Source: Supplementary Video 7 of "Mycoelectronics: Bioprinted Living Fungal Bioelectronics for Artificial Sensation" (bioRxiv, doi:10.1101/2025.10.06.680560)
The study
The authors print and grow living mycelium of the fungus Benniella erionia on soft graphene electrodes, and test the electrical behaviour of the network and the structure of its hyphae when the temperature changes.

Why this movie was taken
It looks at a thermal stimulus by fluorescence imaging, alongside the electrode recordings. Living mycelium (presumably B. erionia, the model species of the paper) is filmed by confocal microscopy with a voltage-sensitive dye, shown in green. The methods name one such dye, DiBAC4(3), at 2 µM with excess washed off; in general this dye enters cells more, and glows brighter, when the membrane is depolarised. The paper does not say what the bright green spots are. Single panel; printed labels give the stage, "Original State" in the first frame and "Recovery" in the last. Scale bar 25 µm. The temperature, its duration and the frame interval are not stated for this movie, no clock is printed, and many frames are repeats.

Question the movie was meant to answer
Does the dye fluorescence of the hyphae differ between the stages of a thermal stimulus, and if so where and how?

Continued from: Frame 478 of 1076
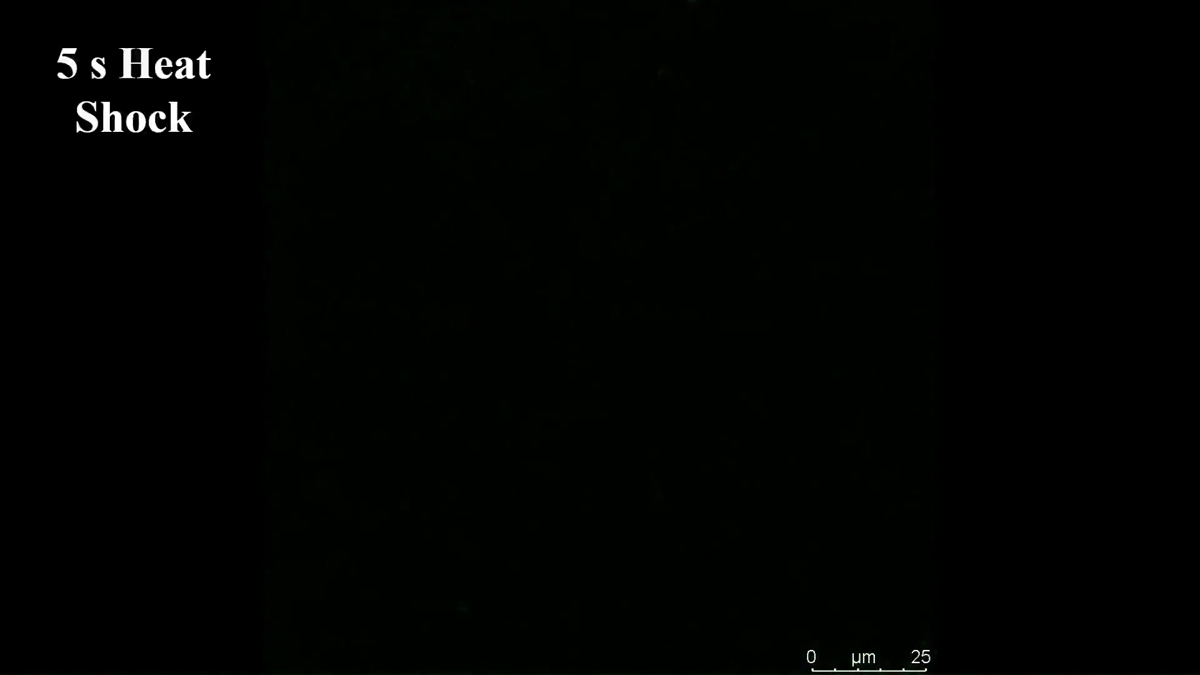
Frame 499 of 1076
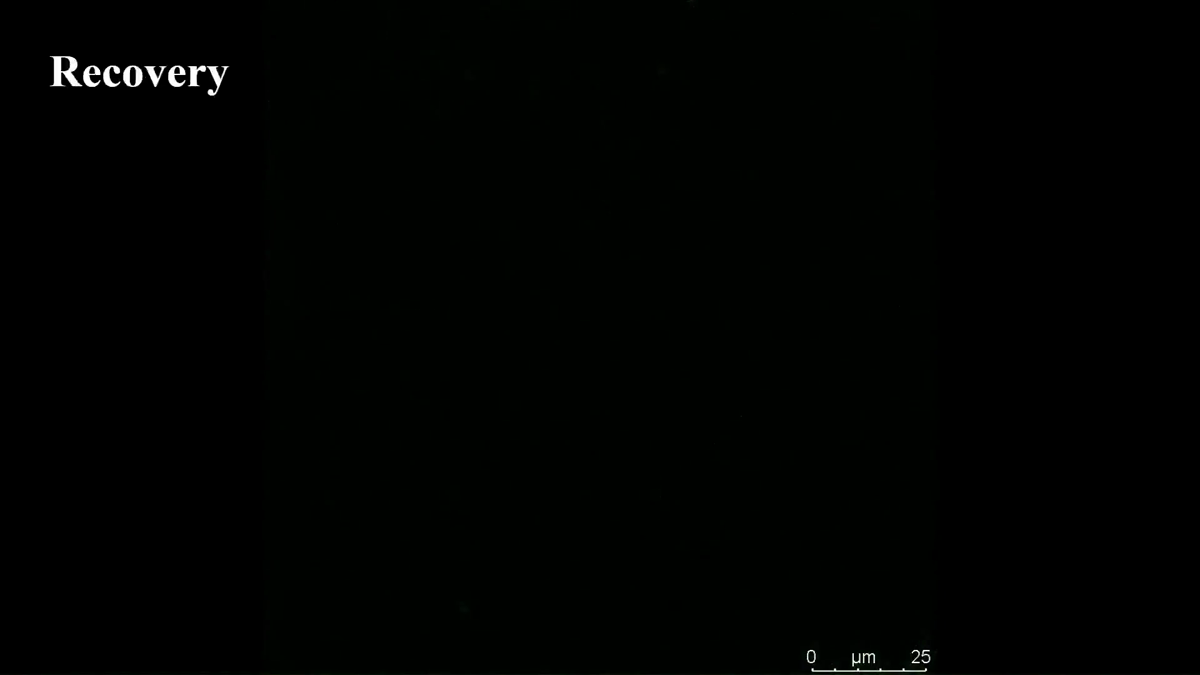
The mycelium now enters the stage labelled "Recovery", but no dye signal has returned: the shafts stay undetectable, and only the barest traces persist at the isolated spot below the network and at one in the upper part. The fade has levelled off near the detection limit, so a further fall in hyphal signal could not be seen.

The label presumably means heating has ended, though it does not show when the hyphae cool. How signal returns could help separate the explanations. Emission weakened by warmth should rise everywhere as the sample cools, and refocusing should sharpen structures as they brighten. Re-entry of a dye such as DiBAC4(3) after hyperpolarisation would probably refill the cytoplasm over seconds to minutes. Bleached dye would largely stay dark, since excess dye was reportedly washed off and little would remain outside to replace it. Hyphal voltage and integrity remain unreadable here.

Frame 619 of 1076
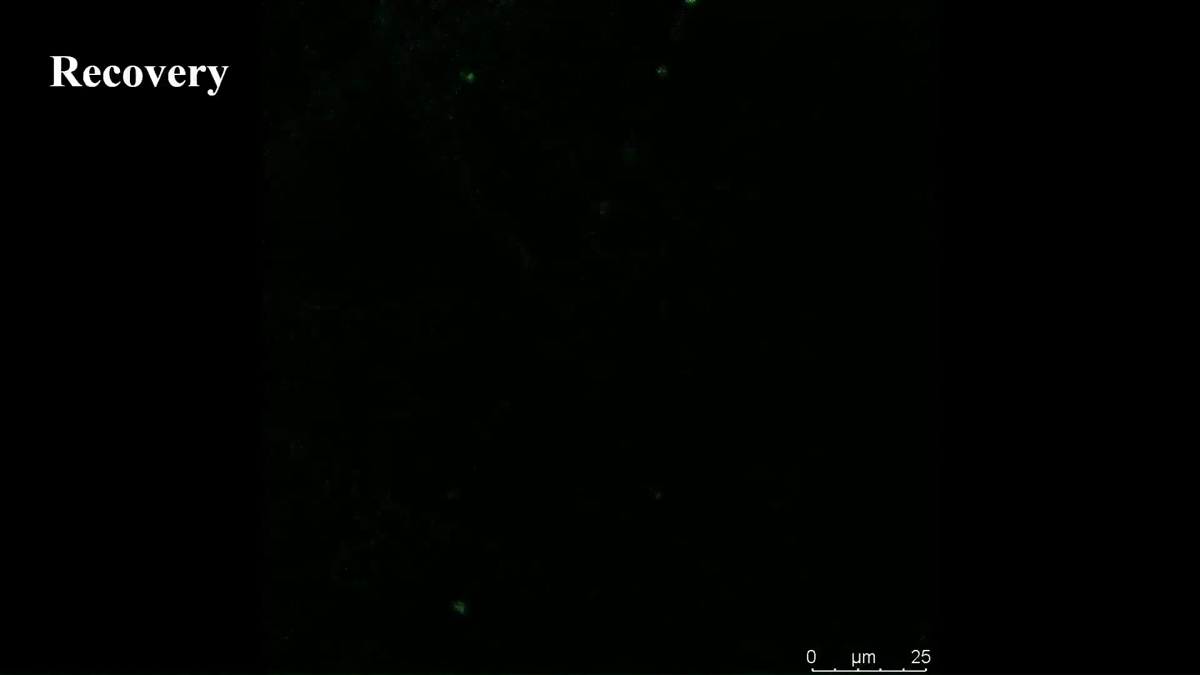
The mycelium begins to regain dye signal after a long, dark start to recovery, with the first rise near frame 580–600. The isolated spot below the network and the upper spots emerge first, and with them faint traces of the broad upper hyphae and of the long diagonal hypha's stretch before the crossing. These structures return in their original places, so at least these parts of the network were not lost or grossly displaced, and irreversible bleaching, which I had kept open, cannot explain most of the fade.

The return is not even. It starts on the side with the broad upper hyphae and the isolated spots: the horizontal hypha has regained about 15% of its signal at that end, but almost none beyond the crossing. This is also the side that kept its signal longest. Brightness alone therefore does not set the order. Cooling that begins on this side, or a tilted sample re-entering focus there first, would both do this. Dye re-entry as hyperpolarisation relaxes could contribute, but the shafts are too dim to show cytoplasmic refilling.

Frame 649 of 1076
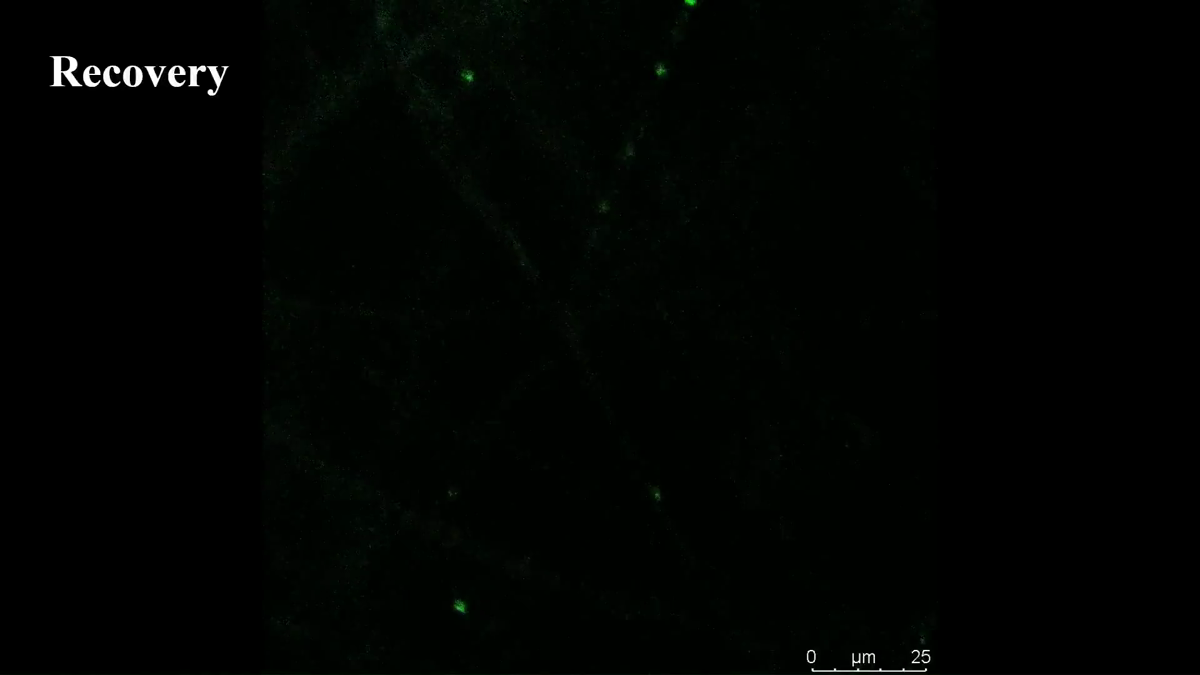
The hyphae themselves now regain dye signal alongside the spots, rising steadily through the interval to roughly a quarter of baseline in both. The recovery sweeps across the field: shafts beside the broad upper hyphae are back to about a third, while those in the lower part beyond the crossing have only about a tenth. Along the horizontal hypha, signal reaches about 30% at the end nearer the upper hyphae and about 10% at the other. All follow their original courses, so these filaments survived without visible displacement or gross breakage, though small membrane leaks would not show.

Along one hypha this could look like a travelling signal. However, hyphae running in other directions, separate spots and the space between them share the same gradient, so it belongs to the field and not to conduction within a filament. A cooling gradient, or a tilted sample returning to focus, is more likely. If the dye is DiBAC4(3), some re-entry as hyperpolarisation relaxes is possible, but it should not be ordered this way. The return is therefore not a clear readout of membrane voltage.

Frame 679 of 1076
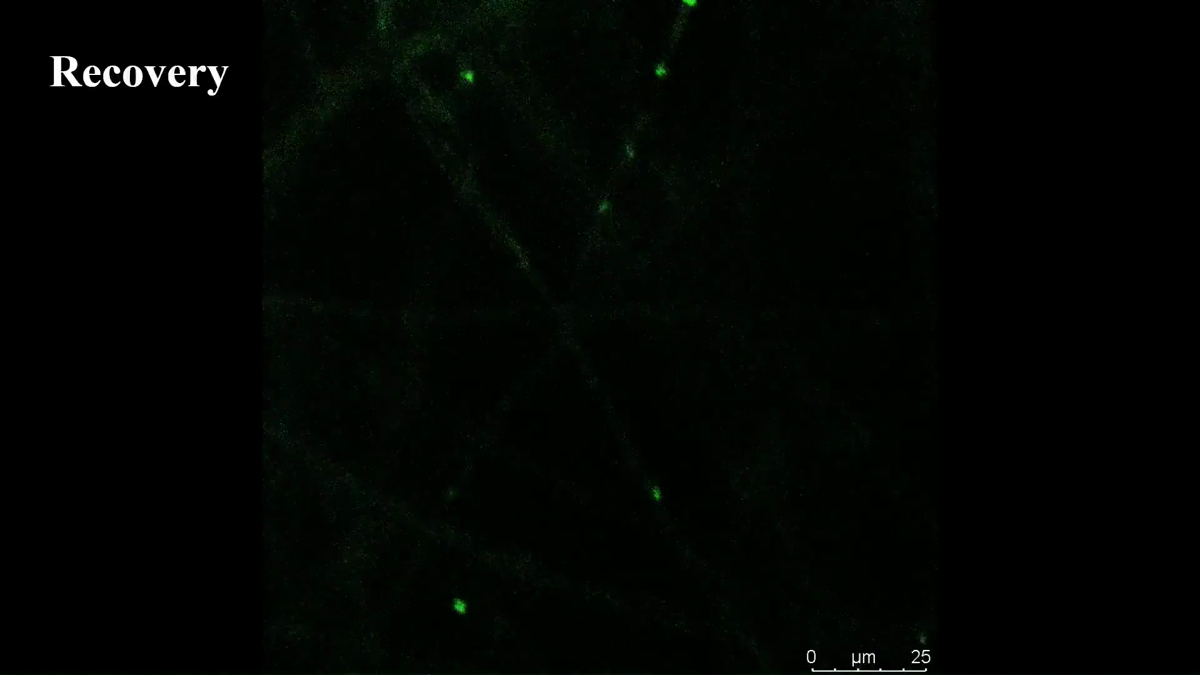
The mycelium keeps regaining dye signal, now to a little under half of baseline in shafts and spots. The side-to-side difference persists: shafts beside the broad upper hyphae are above half, those in the lower part beyond the crossing about a fifth. The horizontal hypha shows it along its own length, about half recovered at the end nearer the upper hyphae and about a quarter at the far end. The long diagonal hypha can again be followed through the crossing to the spot beyond it.

The same order in unrelated hyphae and in the gaps between them makes a travelling electrical signal unlikely. The stretch before the crossing is again the brightest part of the long diagonal shaft, supporting a lasting difference in dye-binding material or focus rather than a local voltage. The pattern is not a simple copy of the original: the gaps between hyphae return more slowly than the hyphae. A slightly different focal plane, or dye rearranged during heating, could explain this. Hyphae keep their courses, showing no gross heat damage.

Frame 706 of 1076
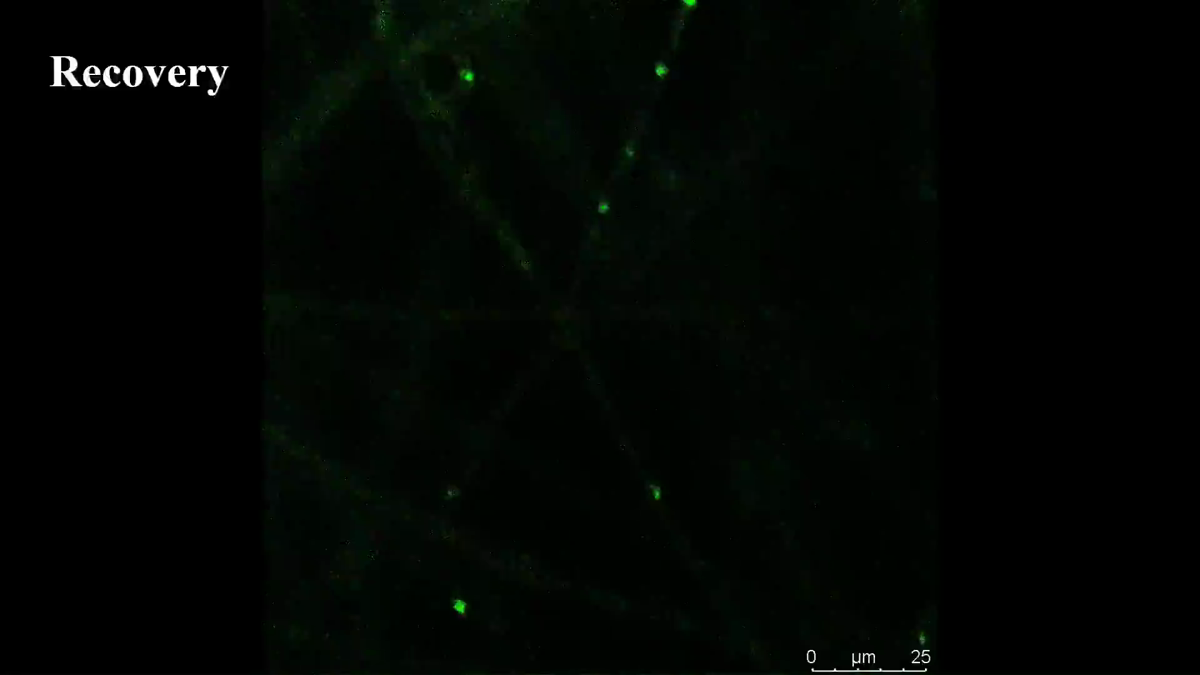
The mycelium's dye signal keeps climbing without a plateau: over the interval shafts gain about 35% and spots about 40%, reaching roughly 60% of baseline. The spot nearest the crossing becomes brighter and more compact, and the faint spot on the thin hypha running down from the crossing comes out more clearly. The far side of the field still lags, with the horizontal hypha about three-quarters recovered at one end and under a third at the other. The shafts look smoother here because of video compression, which does not show dye spreading evenly through the cytoplasm.

Shafts and spots rising at similar rates argue against dye refilling only the cytoplasm, as relaxing hyperpolarisation would predict. The lag across the field again points to cooling or focus recovering from one side.

A dark, rounded area beside the isolated upper spot is again outlined by signal, as it was before heating, so it is not a new structure. It is probably a gap enclosed by hyphae, or an unstained compartment.

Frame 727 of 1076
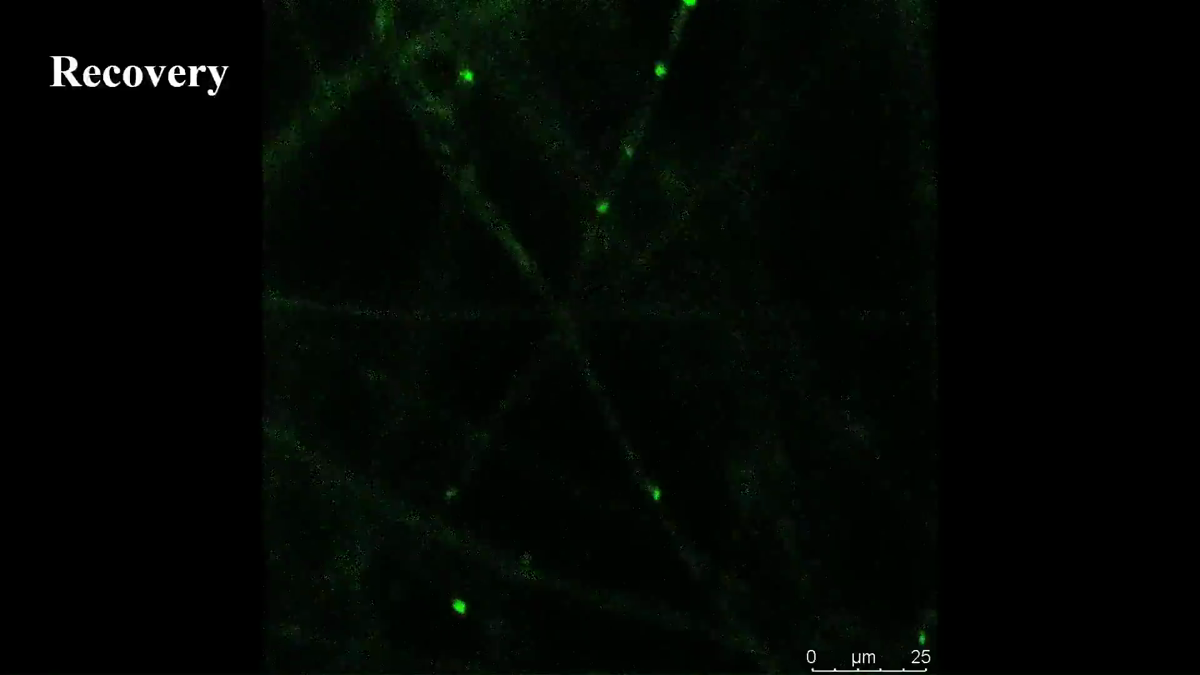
The mycelium continues to regain dye signal, shafts rising about 28% and spots about 17% over the interval, to between 70 and 80% of baseline. The long diagonal hypha becomes nearly continuous through the crossing, and thin hyphae beyond it emerge from the background. Along the horizontal hypha, the end nearer the broad upper hyphae has returned to its original signal, while the far end has recovered only about 60%.

Shafts gain more than spots, partly because the brightest spots approach saturation, although the middle spot in the row and the faint spot on the thin hypha also gain only modestly. If the dye is DiBAC4(3), that weakly favours some cytoplasmic re-entry as hyperpolarisation relaxes. The far side's delay, shared by separate hyphae, still fits a gradual field-wide return of light, by cooling or focus, better than a membrane event. The background between hyphae stays far below its original level, which makes the hyphae stand out more. Hyphae keep their courses.

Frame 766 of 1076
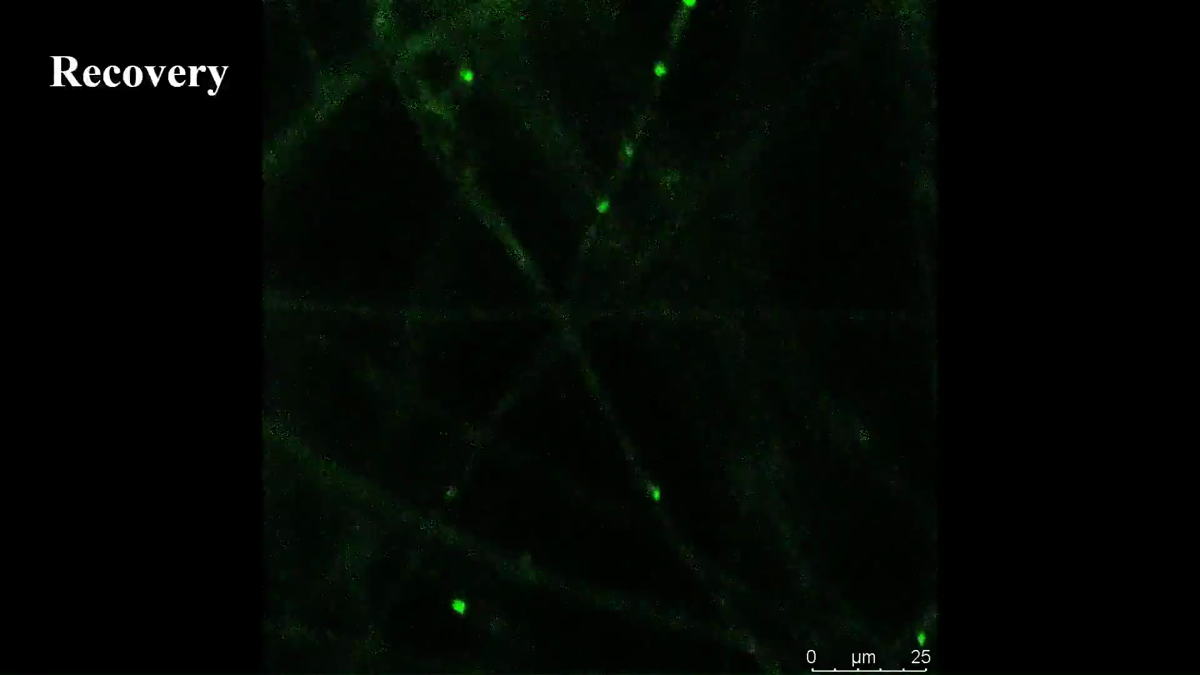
The mycelium still regains dye signal appreciably, shafts by about 20% and spots by about 15%, so that shafts on average are back near their original signal. The far side now catches up: the horizontal hypha is close to baseline along its whole length. The hypha carrying the row of spots can be followed between them and down to the crossing, and the thin hypha below the crossing forms a more continuous line.

The middle spot in the row brightens too, which weakens my earlier hint that shafts were refilling independently of spots. The small spot on the thin hypha does not, staying near half its original signal. It may have lost dye, bleached or left the focal plane. The catching-up of the lagging side, without a front confined to any hypha, fits the end of a cooling or refocusing gradient. If the dye is DiBAC4(3), a small late re-entry cannot be separated from this rise.

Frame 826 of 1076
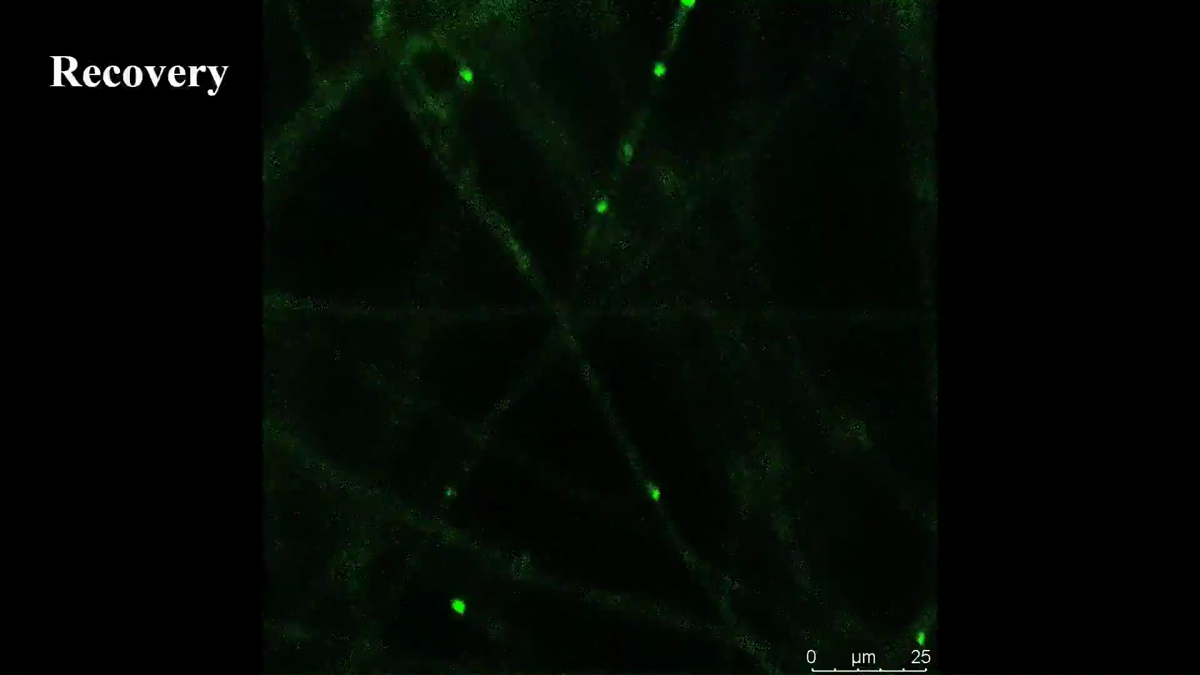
The mycelium completes its recovery in this interval, with a last rise of about 10% in both shafts and spots that flattens towards the end. Most of it comes from the side that had lagged, beyond the crossing, where diffuse patches beside the lower part of the long diagonal hypha also come up. These patches are brighter than before heating and are probably hyphae above or below the focal plane.

Shafts on average now slightly exceed their original signal, while the gaps between hyphae stay about a third darker, so the hyphae stand out more than at baseline. If the dye is DiBAC4(3), that could mean a little more dye held inside hyphae, as after a mild depolarisation. However, the gain is unequal: the broad upper hyphae are stronger, while the oblique hypha leading from the crossing past the row of spots is weaker. A small change of focal plane would do this more readily than a network-wide voltage change.

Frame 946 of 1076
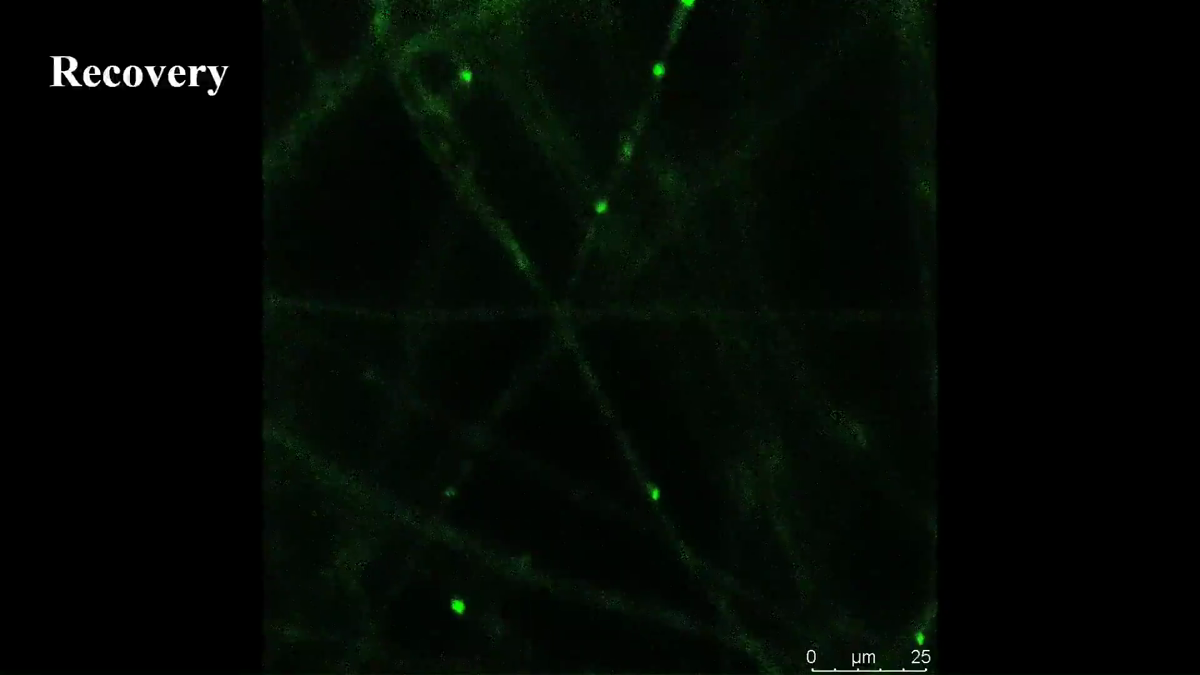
The mycelium holds its recovered state, with no new voltage event. Shaft and spot signals stay level to within a few per cent, and the last difference between the two sides of the field disappears. A late depolarisation, or slow re-entry of a dye such as DiBAC4(3), should have brightened the shafts progressively, so neither is supported here. The network continues to drift together by roughly 0.1 µm, so scanning is still in progress, and the lack of renewed fading suggests that bleaching is slow under this illumination.

The spots have stayed in place along their hyphae through the whole loss and return of signal. This makes freely carried vesicles less likely than anchored compartments or dye stuck to the wall. The dark rounded area beside the isolated upper spot also persists, but its identity remains unresolved.

